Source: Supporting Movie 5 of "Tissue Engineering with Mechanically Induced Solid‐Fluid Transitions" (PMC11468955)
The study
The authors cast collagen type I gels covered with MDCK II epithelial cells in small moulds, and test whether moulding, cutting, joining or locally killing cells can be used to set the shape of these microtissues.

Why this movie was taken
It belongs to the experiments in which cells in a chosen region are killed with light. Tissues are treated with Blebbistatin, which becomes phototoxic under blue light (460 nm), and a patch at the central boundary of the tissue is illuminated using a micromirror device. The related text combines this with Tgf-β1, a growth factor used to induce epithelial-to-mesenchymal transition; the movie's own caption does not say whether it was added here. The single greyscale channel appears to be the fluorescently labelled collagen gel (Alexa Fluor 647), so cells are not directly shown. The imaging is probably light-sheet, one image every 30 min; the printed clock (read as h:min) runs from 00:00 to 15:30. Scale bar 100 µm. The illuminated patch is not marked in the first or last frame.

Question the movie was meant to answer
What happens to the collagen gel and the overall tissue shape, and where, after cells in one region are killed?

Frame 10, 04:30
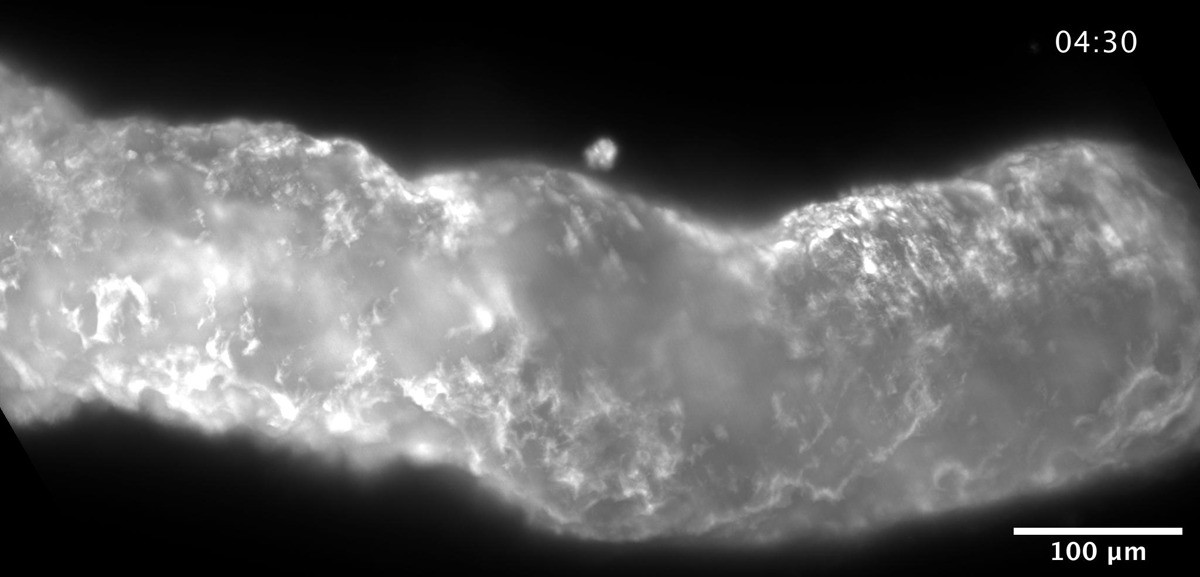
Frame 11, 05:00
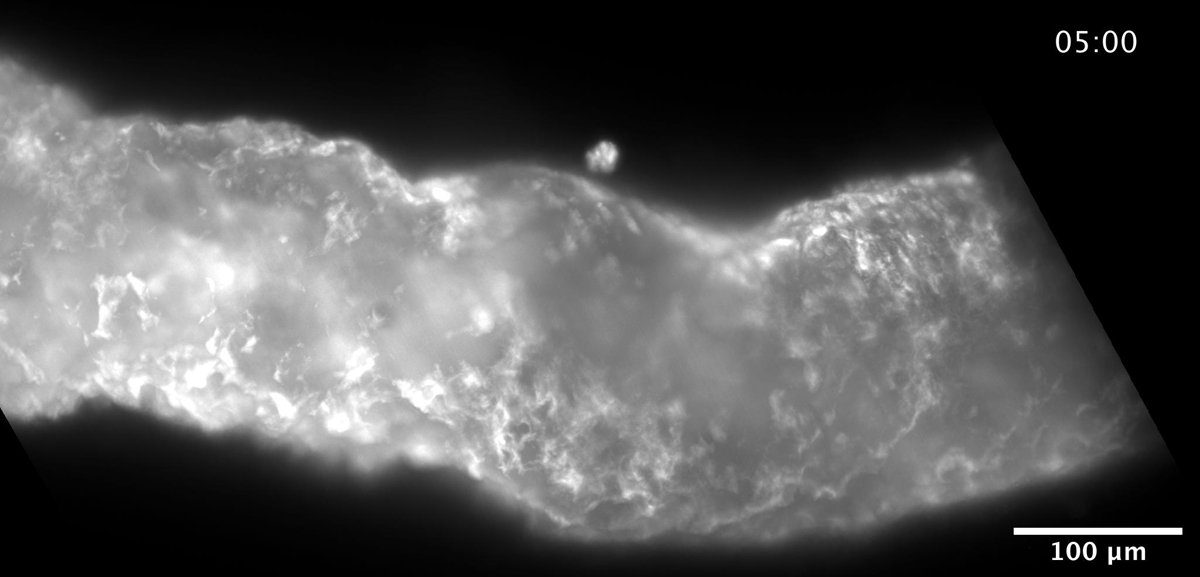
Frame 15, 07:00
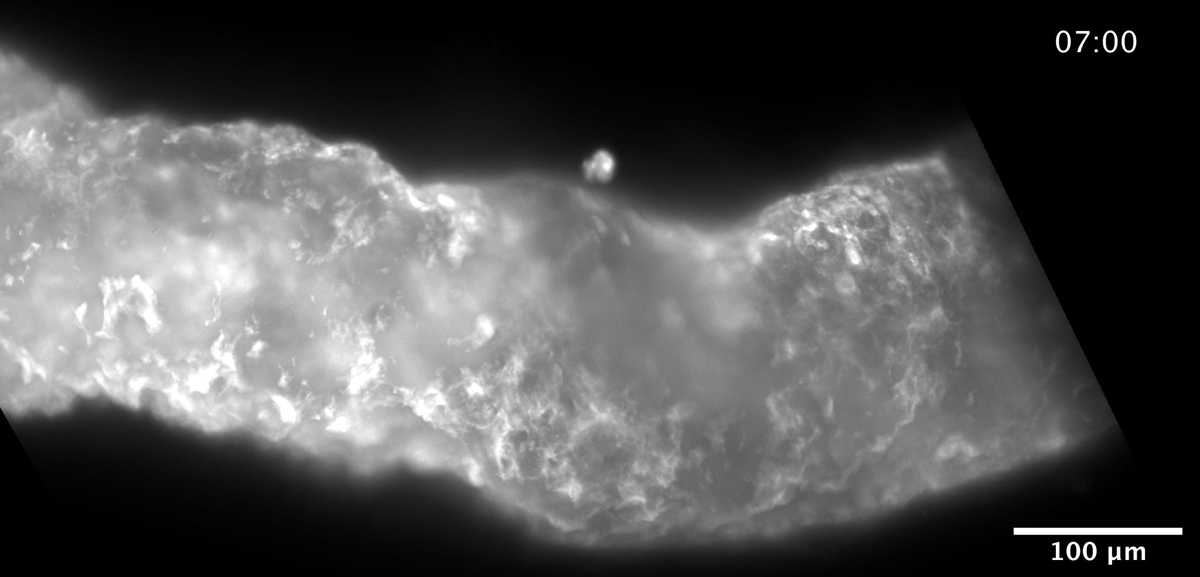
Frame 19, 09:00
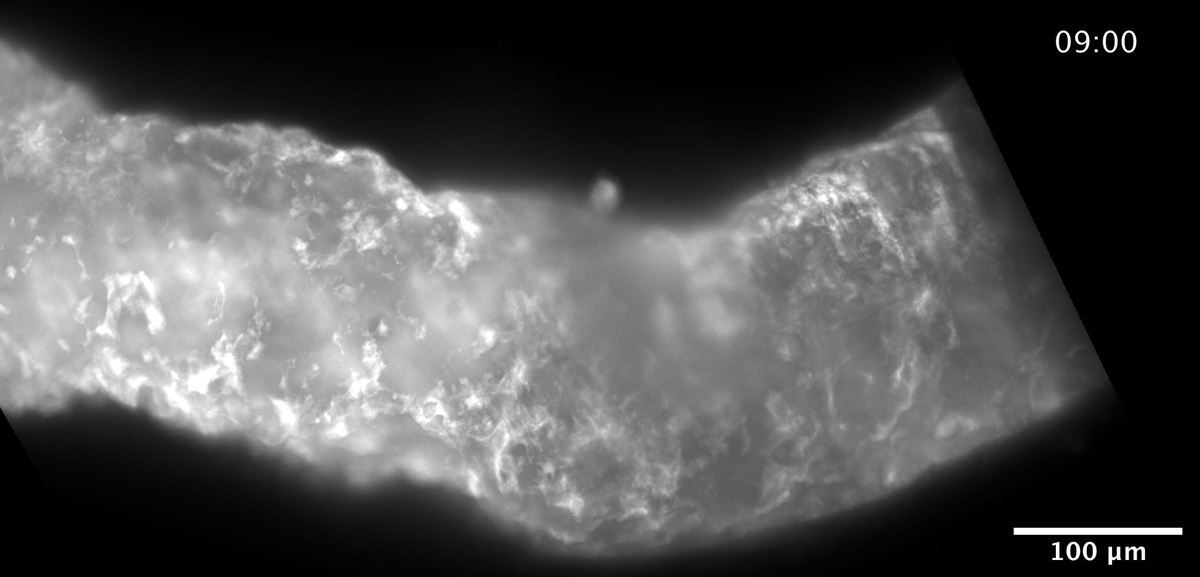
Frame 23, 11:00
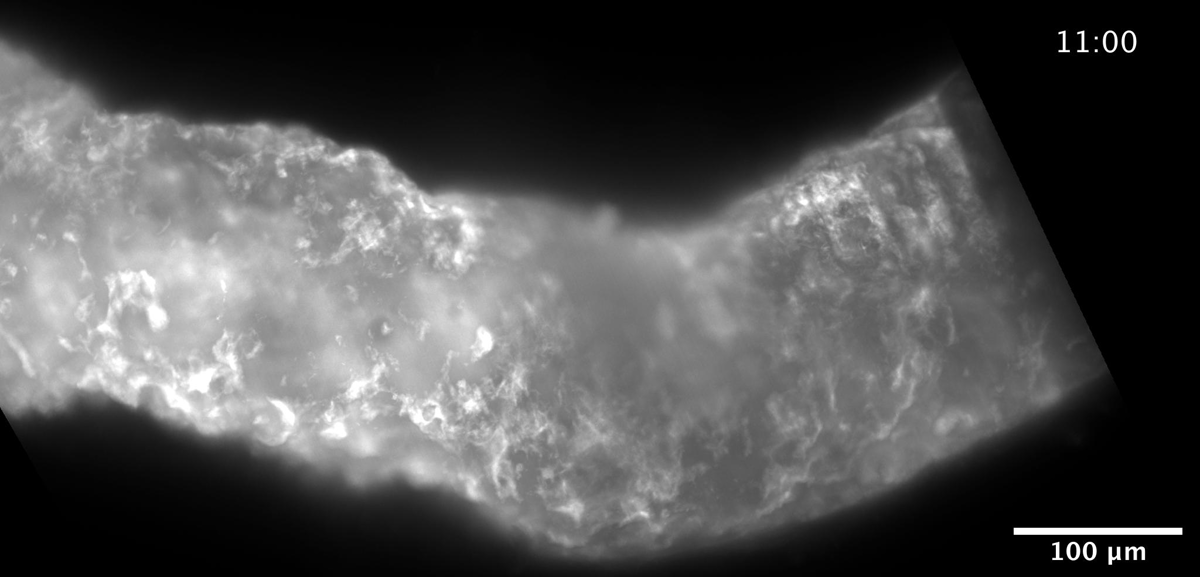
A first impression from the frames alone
The compressed bulge may have buckled out of the imaging plane, which would explain the renewed folding after the pause. Frames: folding nearly pauses at 06:00-07:00. Between 07:00 and 09:30 several changes then coincide: the bulge flattens, the notches merge, the margin becomes hazy, the small body at this margin drops and blurs, and the right arm lifts faster. The notes treat these separately and explain the flattening as a taut margin. Known: a compressed surface layer can relieve excess length by buckling sideways, and loss of that resistance lets a hinge close quickly. Inference: the bulge could have rolled or buckled in depth, so haze, flattening and faster folding would be one mechanical event. This would also rescue the earlier compression idea that was dropped at 09:00.

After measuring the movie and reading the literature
Folding restarts as the hinge bulge blurs
In one light-injured microtissue the fold slows at six to seven hours and then speeds up while the bulge at its hinge flattens and its centre loses focus, but these changes build up over hours and nothing shows that a sudden sideways buckling released the fold.

What cannot be tested comes first: this is one tissue, no z-stack is released, and no second movie shows collagen. Depth, true margin length and cause are therefore untested.

The microtissue, a collagen core with an epithelial skin, folds toward a patch where cells were killed. The first reader saw folding nearly stop, then resume while the bulge between two creases flattened and blurred, and proposed that the bulge buckled out of view and released the hinge.

The restart is real. From the lower margin the bend grows 3.69° per hour until 06:00, 0.50 until 07:00 and 4.15 until 09:30. Six of six measuring windows agree. The upper margin shows the speed-up but scarcely the pause, so the pause is the weaker half.

The coincidence is partly real. At the bulge centre, under the small body, fine collagen detail falls from 05:30 levels to 36-74% at 07:00 and 9-30% at 08:30, while four of five control patches hold steady. Flattening is also fastest during the restart. But the outer hinge had already lost its detail by 07:00, flattening began earlier with two of three anchors, and the body blurs sharply only after 08:30. The changes are staggered, spreading from the flanks to the centre.

A sudden buckling might hide margin length. None vanishes in projection: the crease flanks approach smoothly, and the margin between them shortens at 11.8 µm per hour in the first bout and 5.5 in the second. The margin exceeds its chord by only 3.1 to 4.7 µm, and this rises slightly.

Some movement in depth is likely. The body crosses the outline as it blurs, two low-hinge landmarks shift 3 to 6 µm toward the lower margin, and the right arm shortens a few percent in view. Compaction could also explain the last two. The simplest reading is that the gel compacts, the tissue folds in two bouts, and the hinge surface turns or sinks from clear view as it folds. That this movement drives the second bout remains possible, about 15%. What ended the slow-down is unknown.

The paper shows three time points (Figure 4g): creases around the bulge at 4 h, and a fold with no bulge and a hazy hinge at 16 h. It reports creases, compaction and final bend, but no time course. The nearest published idea I opened is two-step, compression-aided folding in fly embryos. What is left as new is a timing detail in one tissue.

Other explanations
1. Bulge rolls or buckles in depth and thereby releases the fold (the reader), about 15%. For: bulge centre fades from 06:00, fastest at 07:30-08:30, with controls mostly steady; flattening is fastest then (3 of 3 anchors); body rolls over the margin. Against: outer-hinge haze was complete by 07:00; flattening began earlier with 2 of 3 anchors; body blurs sharply only after 08:30; projected margin minus chord is 3.1-4.7 µm throughout and rises slightly, so no projected slack vanishes. Cause untested.
2. Real smoothing without depth motion (cells re-covering the patch, collagen texture lost or compacted), about 15%. For: cells enter the killed patch in Movie 4. Against: the small body also blurs and the outline softens.
3. Focus, stage or registration artefact as main cause, about 10%. For: field shift at 05:00 with a texture step 0.032 to 0.025, and controls dim a little. Against: left arm, right arm and low hinge keep their texture 07:00-09:30.
4. The body drifted independently: would explain only its own late blur.

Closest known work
PMC11468955 (source, opened): same movie; creases, compaction and final bend reported. Left as new: the timing (slow-down, restart) and the staggered flattening and blur, in one tissue.
PMC8896829 (opened, passages): nearest idea. Drosophila mesoderm folds in two steps, the second independent of myosin, modelled as snap-through buckling under compression. Differs: embryo epithelium, perturbation evidence.
PMC11244807 (opened, passages): model of compressive instability and densification in collagen under cell contraction; no tissue hinge.
PMC6018151 and PMC7616085 (abstracts in search only): buckling of contracting actomyosin sheets; theory of epithelial buckling.

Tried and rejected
Margin trace contaminated by the body, redone masked. Field-edge fit picked up tissue, unused. Dense-flow residual shows no hinge burst at 07:00-09:30 but was never validated on a known depth move. Left-arm flow strain unstable, ignored. Hinge-average texture alone suggested the haze was over by 07:00 and its changes did not follow bend rate (r = 0.19, edge 0.05); bands and tracked patches showed a later fade at the bulge centre, so I moved the interpretation from not supported to partly supported. Movie 4 margin measurement unusable, probably clock text and field edges. First robustness run crashed, repeated in a check.

